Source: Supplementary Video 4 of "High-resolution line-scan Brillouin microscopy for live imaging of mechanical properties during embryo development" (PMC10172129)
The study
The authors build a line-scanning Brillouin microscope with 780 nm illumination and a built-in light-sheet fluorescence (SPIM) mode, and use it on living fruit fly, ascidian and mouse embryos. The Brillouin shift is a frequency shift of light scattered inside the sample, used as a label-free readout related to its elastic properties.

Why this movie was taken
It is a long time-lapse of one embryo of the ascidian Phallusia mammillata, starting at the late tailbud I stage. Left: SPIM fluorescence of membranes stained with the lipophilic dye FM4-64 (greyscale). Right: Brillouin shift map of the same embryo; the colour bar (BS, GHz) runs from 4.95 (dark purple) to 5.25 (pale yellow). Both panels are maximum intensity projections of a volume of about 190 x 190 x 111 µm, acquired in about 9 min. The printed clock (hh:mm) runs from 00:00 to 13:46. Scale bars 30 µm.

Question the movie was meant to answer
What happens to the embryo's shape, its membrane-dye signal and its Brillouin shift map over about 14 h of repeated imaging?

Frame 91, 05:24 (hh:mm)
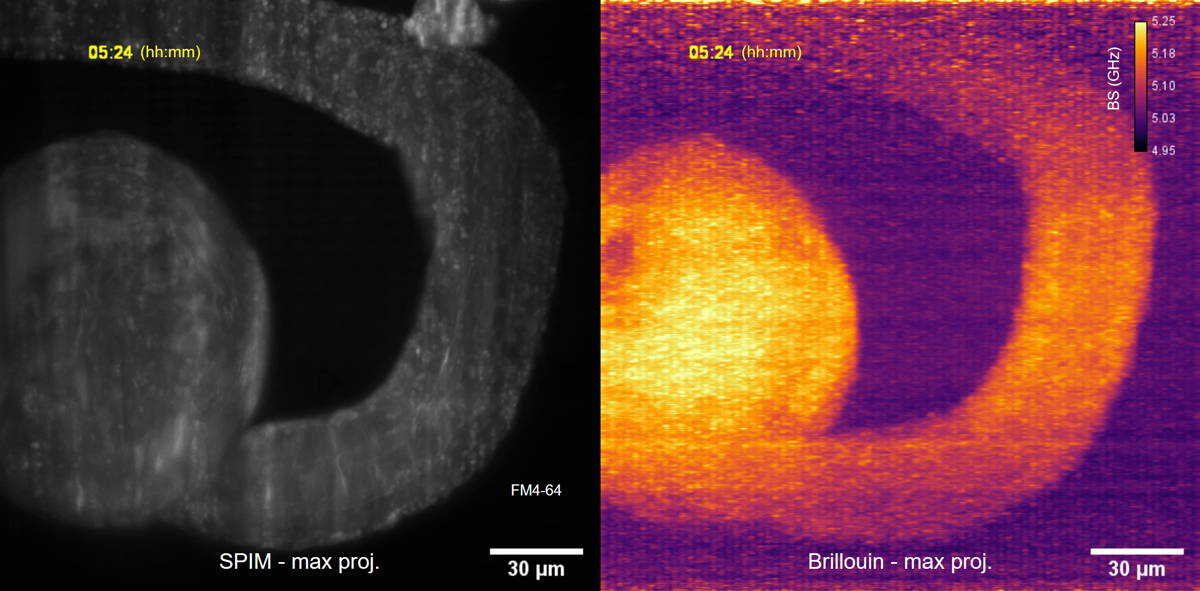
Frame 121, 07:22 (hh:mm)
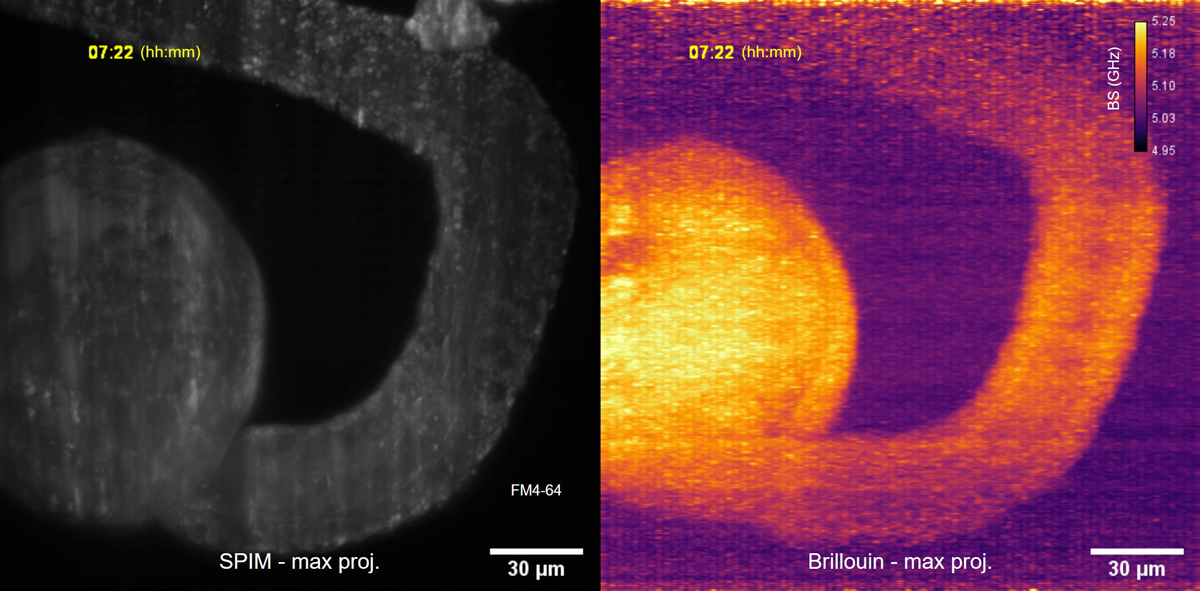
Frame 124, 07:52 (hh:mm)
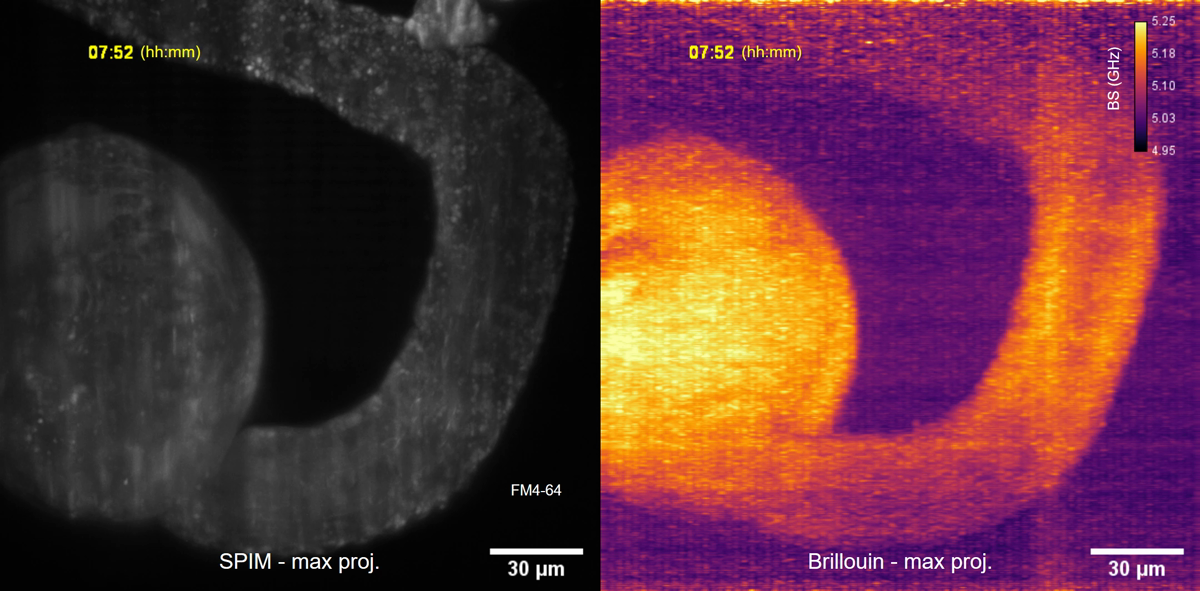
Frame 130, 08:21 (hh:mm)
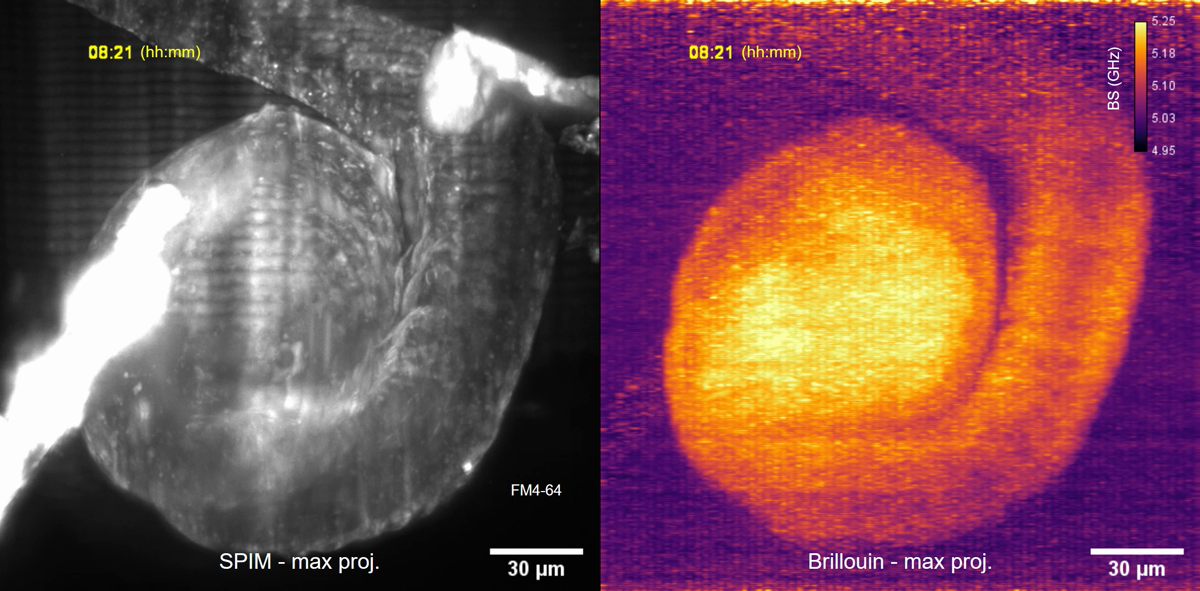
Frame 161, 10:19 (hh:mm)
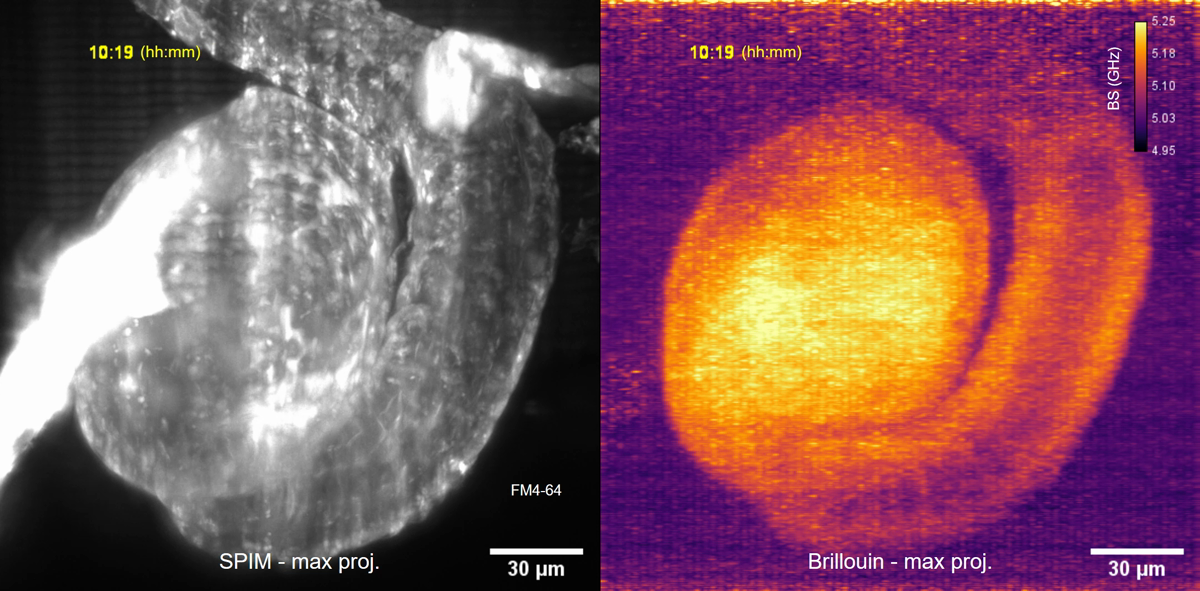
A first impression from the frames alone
The tail gains a low-shift axis that deepens for about eight hours, across a large mechanical disturbance. Seen: the tail is almost uniform in Brillouin shift at first. A lower axis is faint near 05:24, plain by 06:53-07:22, and keeps falling (noted as 5.16 to 5.14 to about 5.09 GHz) while the flanks fall much less. It survives the fold at 08:21 and broadens afterwards. Established: ascidian notochord cells open extracellular pockets that fuse into one lumen. Inference: the map shows a notochord becoming a fluid-filled rod without any label, and hollowing is robust enough to continue in a strongly bent tail. A maximum projection works against seeing a low-shift cavity, so the real contrast is probably larger.

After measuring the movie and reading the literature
Tail rod hollows out in sea squirt embryo
In the one sea-squirt embryo filmed, a fluid-like cavity opens along the middle of the tail in the second half of the movie and lowers the Brillouin signal there; the authors' captions already point this out as tail vacuoles with a low Brillouin shift.

An ascidian larva stiffens its tail with a notochord, a single file of 40 cells that hollows into a tube: pockets open between neighbouring cells, expand and fuse (established for Ciona). Is a darkening tail axis in a projected Brillouin movie of one Phallusia embryo this process?

What cannot be tested comes first. There is no notochord marker, no embryo with blocked lumen formation, no 3D stack and no second embryo. Tissue identity, extracellular position and cause are therefore inferences.

The observation is real. The tail cross-profile is flat for two hours; a central trough reaches 11 MHz at 5.4 h, 40 MHz at 8.4 h and 60 MHz at 13.8 h. The axis falls from 5.171 to 5.088 GHz, the right flank by only about 27 MHz. Measured in fixed windows the dip stops growing at about 10 h: late on, the trough mainly widens.

A maximum projection cannot say what the trough is, since one bright voxel above or below hides a cavity. A single optical plane of the same embryo can. At a 5.06 GHz threshold a closed hole in the centre of the tail is absent at 15 of 15 time points before 7.4 h and present at 14 of 14 from then on, always poorer in membrane dye than its wall. In section it grows from 22 to 781 square micrometres. Its shift falls from 5.046 to 5.015 GHz; sea water reads 4.98 and the wall about 5.10. It sits within 2.4 micrometres of the projection trough at 13 of 13 unsheared points. A mouse blastocyst cavity behaves alike, dark in the plane and mostly masked in projection.

So a fluid-like axial cavity is seen; notochord lumen is by far its likeliest identity. Fusion of pockets is suggested only, because one plane through a curved, moving tail cannot separate fusion from a tilted section.

The first reader's stronger claim, that hollowing is robust to strong bending, is not supported. Growth after the 08:21 displacement is seen at 5 of 5 thresholds, but only two earlier points hold a cavity at 5.06 GHz, and area drops between them, so no before-and-after rate exists. The tail is curled from the start and its strain was not measured.

The result is not new. The caption of Supplementary Video 3 says 'Note the vacuoles forming in the tail, which are clearly distinguishable by their lower Brillouin shift', and this movie is titled as showing vacuole formation. Figure 3 shows an early time point only and plots no notochord; Supplementary Figure 1 shows 16-cell embryos. What is left is a one-embryo, one-plane time course of something the authors already named.

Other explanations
1. Projection artefact or depth-dependent signal loss with no cavity (about 2%). For: a maximum over noisy voxels depends on how many are tissue (simulated excess with an assumed 30 MHz noise: 17 MHz for 2 voxels, 46 MHz for 10), so trough depth is not lumen shift. Against: a walled hole in the unprojected plane.
2. Softening of notochord cytoplasm or intracellular vacuoles, not an extracellular lumen (about 5%). For: the authors' word 'vacuole'; the projection axis already sags 3.3 MHz/h between 2.5 and 5.4 h, before a hole is resolved. Against: dye-poor hole near sea-water shift; Ciona literature. The early sag may be tail thinning or sub-resolution pockets; not separable.
3. Neural canal or endodermal strand space (about 1%). For: no marker excludes it. Against: central and far too wide.
4. Damaged or swelling tissue after long imaging (about 1-2% as the sole cause; a late contribution is not excluded). For: flanks fall about 27 MHz late. Against: begins before 08:21, closed and axial; authors report normal development, n=6.

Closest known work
NEAREST: PMC10172129 (source, opened): same embryo, same low-shift tail cavities named in captions. Left over: a time course in one plane and the tissue reading.
PMC10007804 (opened, passages): in Ciona, pockets appear between adjacent notochord cells at about 18 hpf, expand to 24 hpf and fuse to one lumen; same process, other genus, fluorescence not Brillouin.
PMC7661463 (opened, passages): review of Ciona notochord polarity and extracellular lumen; no Brillouin.
PMC10703689 (opened, passages): stimulated Brillouin of zebrafish notochord region, with cerebrospinal fluid read at 5.03 GHz; same kind of fluid-versus-tissue contrast, no hollowing time course.
PMC9698811, PMC10014252 (not opened; abstract listings): genes needed for Ciona notochord lumen.
No other Brillouin paper on ascidian hollowing surfaced in seven searches.

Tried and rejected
AGAINST MY READING: (a) cavity area fell just before the event, so my earlier 'before' slope of 35 um2/h, which included a point after the event, is withdrawn; without it the slope is 0-39 um2/h depending on threshold. (b) Fixed-window dip stops growing at about 10 h. (c) Late growth depends on threshold: 62-171 um2/h after 11.3 h. (d) The axis sags slowly before any cavity is resolved. (e) Flanks also fall late. (f) At 9.3 h, in the sheared frame, the dye contrast is weak (0.94).
METHOD: two cavity segmentations lost the late cavity where the thin wall leaked or touched the window; opening the mask gave a full series. Pure gain change of SPIM at 08:21 rejected: plane background 2.0 to 2.4, plane tail 44 to 55, whole-field projection mean 35 to 108 driven by a bright mass in view; the cause is not established. Mouse control: the blastocyst cavity is dark in the plane and largely filled in by maximum projection.

